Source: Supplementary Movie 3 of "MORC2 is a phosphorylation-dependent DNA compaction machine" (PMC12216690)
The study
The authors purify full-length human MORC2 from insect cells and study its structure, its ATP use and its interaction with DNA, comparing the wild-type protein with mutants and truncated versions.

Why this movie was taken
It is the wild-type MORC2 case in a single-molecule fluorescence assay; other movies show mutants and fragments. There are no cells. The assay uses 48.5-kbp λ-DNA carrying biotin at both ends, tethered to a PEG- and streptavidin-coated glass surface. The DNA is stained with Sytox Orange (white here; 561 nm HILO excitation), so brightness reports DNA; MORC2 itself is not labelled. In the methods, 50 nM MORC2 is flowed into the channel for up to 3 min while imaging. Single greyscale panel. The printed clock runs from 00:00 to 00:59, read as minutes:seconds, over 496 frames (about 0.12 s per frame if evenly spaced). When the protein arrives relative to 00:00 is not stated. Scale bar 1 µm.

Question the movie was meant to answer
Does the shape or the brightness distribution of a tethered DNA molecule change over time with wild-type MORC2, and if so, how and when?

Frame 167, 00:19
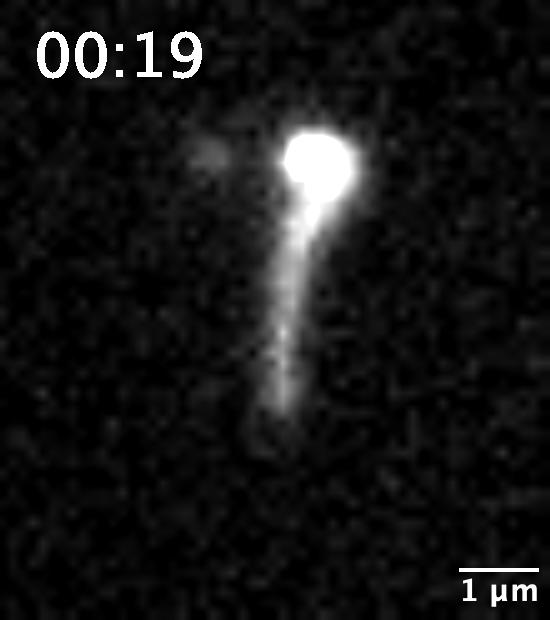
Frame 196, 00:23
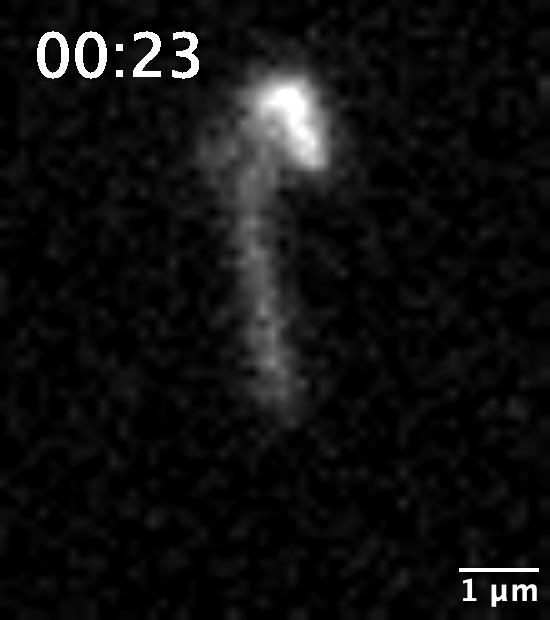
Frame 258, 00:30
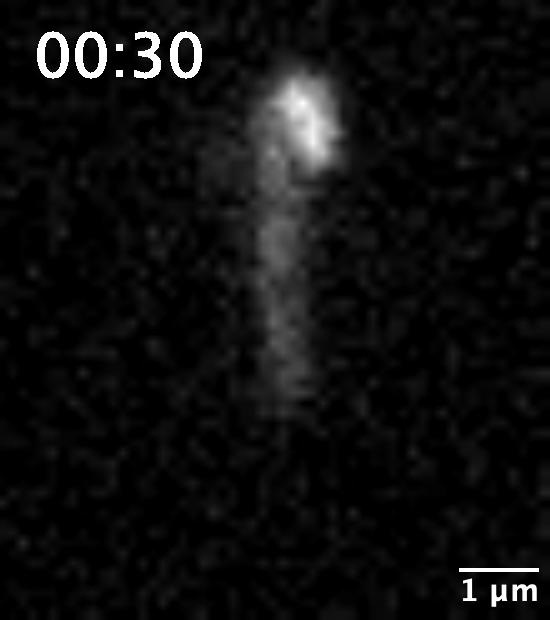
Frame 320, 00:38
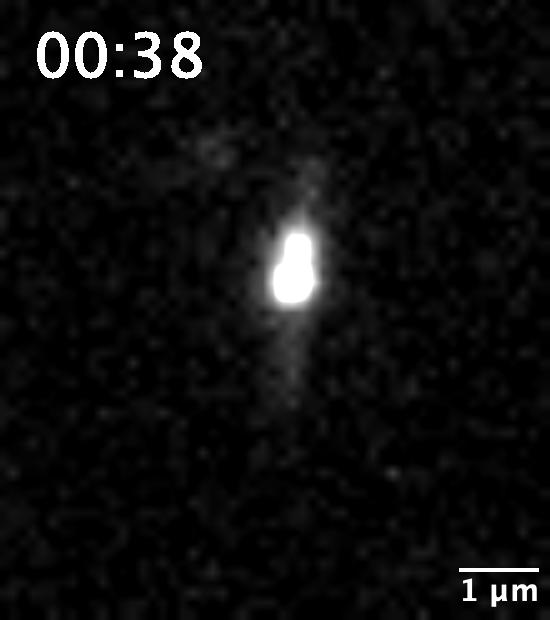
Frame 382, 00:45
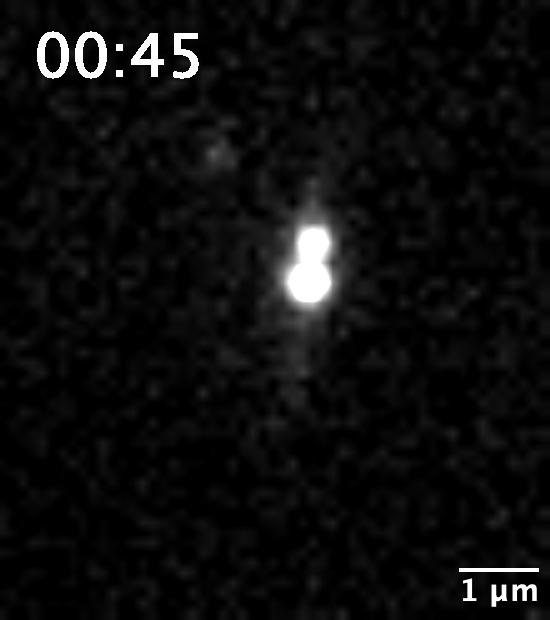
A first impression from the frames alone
The swept loop is lost and stable foci appear in the same 1-3 s: condensation may itself pull the DNA back against flow. Seen: the slack lies at and beyond the upper anchor up to about 00:32. By 00:33 (frame 283) the main dense focus is more than 1 µm inside the span, with only a short dim arm left at the anchor, and by 00:35 two round foci are present. Until then every fold reopened. From notes on companion movies: DNA with the ATP-binding-deficient N39A mutant stays swept throughout, whereas DNA with the PD variant goes from a hook to foci in seconds. Inference: either flow eased and free slack then condensed, or MORC2 bridging or loop capture shortened the DNA until the strands hauled the focus inward against drag. The second reading would make this a force-generating transition. The 1-603 movie, where DNA spreads out again without foci, shows that easing flow alone can also return slack.

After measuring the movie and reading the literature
Flow-swept DNA falls back as MORC2 clumps it
In one molecule, the flow-swept slack of a tethered DNA falls back between its anchors in under a second and is gathered into two clumps over the next seconds; the brightness of the remaining strand gives no sign that the clump hauled the slack in against the flow, but flow was not recorded.

What is missing comes first: no movie records flow, and no protein-free or stop-flow control was available, so why the DNA falls back is inferred.

Wild-type MORC2 gathers doubly tethered DNA into clumps. The first reader saw the flow-swept slack vanish as clumps appeared, and asked whether clumping itself pulls DNA back against flow.

The coincidence is real in this one molecule. The DNA share beyond the upper anchor falls from about 0.3 to 0.04 in about 0.8 s (frames 276-283). A compact spot is first seen in the span at frame 279, the lasting main focus from 282, the second at 297-298. Of five other movies, one (PD) shows the same pairing.

Two things favour slack returning before capture. It enters as a diffuse mass for two frames. And the strand between lower anchor and focus, which should thin at once if a focus were hauled in against steady drag, does not. In a wide window it brightens (2878 to 3474). After removing stray light from the focus the rise is only 5-15%, significant in two of three bands, and absent during the first five frames. Thinning by about 40% follows 2-3 s later.

Controls show foci are not required: S87A and 1-603 lose their caps within about 1-1.5 s with no foci seen (2 of 2), while N39A stays swept.

Other measurements cut the other way. In PD a weak internal spot appears in the same frame as the cap drops, so order cannot be resolved there. Caps last 28 s in wild type and 9 s in PD but about a minute in the two non-clumping cases, although the authors state equal flow; timing set by compaction would explain that. In side-flow Movie 5 a focus forms at the loop apex and the apex recedes by about a quarter of the loop height while loop and neighbour stay swept, although a short flow dip is possible.

I therefore put eased drag followed by condensation at about 60%, full hauling against drag at about 25%, a mixture at about 12%. Partial shortening against flow is seen in one of one side-flow molecule.

The paper shows a loop before and clusters after (Fig. 5b) and a molecule losing flexibility (Supplementary Fig. 12a), and a reviewer raised flow bias, but the steps are not separated. Condensation taking up slack and building tension is established for Sox2 (PMC9271091). What remains new is small: the sub-second sequence, and the untested possibility that flow delays onset.

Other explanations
1) Condensation hauled the whole loop in against steady drag: about 25%. For: (a), (c), (d) above; in Movie 5 (1 of 1 side-flow molecule) an apex focus forms within about 4 frames (789-793), brightest-box share goes 0.17 to 0.26, apex moves from y 138 to 170 and then 153-168, about a quarter of the loop height. A neighbour stays swept (centroid 294 before, 287 in 793-800, 295 in 801-808), though its signal dips from 197k to 159k in 801-808, so a brief flow dip is possible. Against: that retraction is partial and its focus stays downstream; the strand density in Movie 3 does not fall during retraction. 
2) Flow weakened and bridging added to the pull: about 12%; not separable here. 
3) Anchor release, splice or drift: under 3%; both ends persist and no frames repeat. 
Late strand thinning and quieting fit tension generated after retraction, with dye loss as the caveat.

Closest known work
Nearest opened: PMC9271091 (Sox2): doubly tethered λ-DNA forms foci, loses slack and becomes tensed, forces up to 7 pN. Same: condensation takes up slack and makes tension. Differs: other protein, no flow-swept loop followed. Source PMC12216690 (opened): same movie and clustering. Abstracts only: PMC13168374 (ComEA, sub-pN pulling), PMC13189624 and PMC11879086 (MORC2). The 2019 C. elegans MORC-1 study cited by the source was not returned by search and not read. Left as new: the sub-second order of slack return and condensation in one WT and one PD molecule.

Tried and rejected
Faint satellite spot as a flow gauge in Movie 3: too little change, contaminated by the cap. Lateral fluctuation as a flow gauge: condensation also suppresses it. Early-focus detector (brightest-box share): no lasting rise before 276, limited by saturation. Swept share against strand density during flow: rho -0.29, p = 0.009 (196-276) but -0.16, not significant (101-190). Wide-window 20% rise as effect size: cut to 5-15% after halo correction. A clean 'cap first, foci later' order in PD: withdrawn. Movie 5 has no scale bar. Movies 6 and 8 were sampled every 10th and 4th frame.

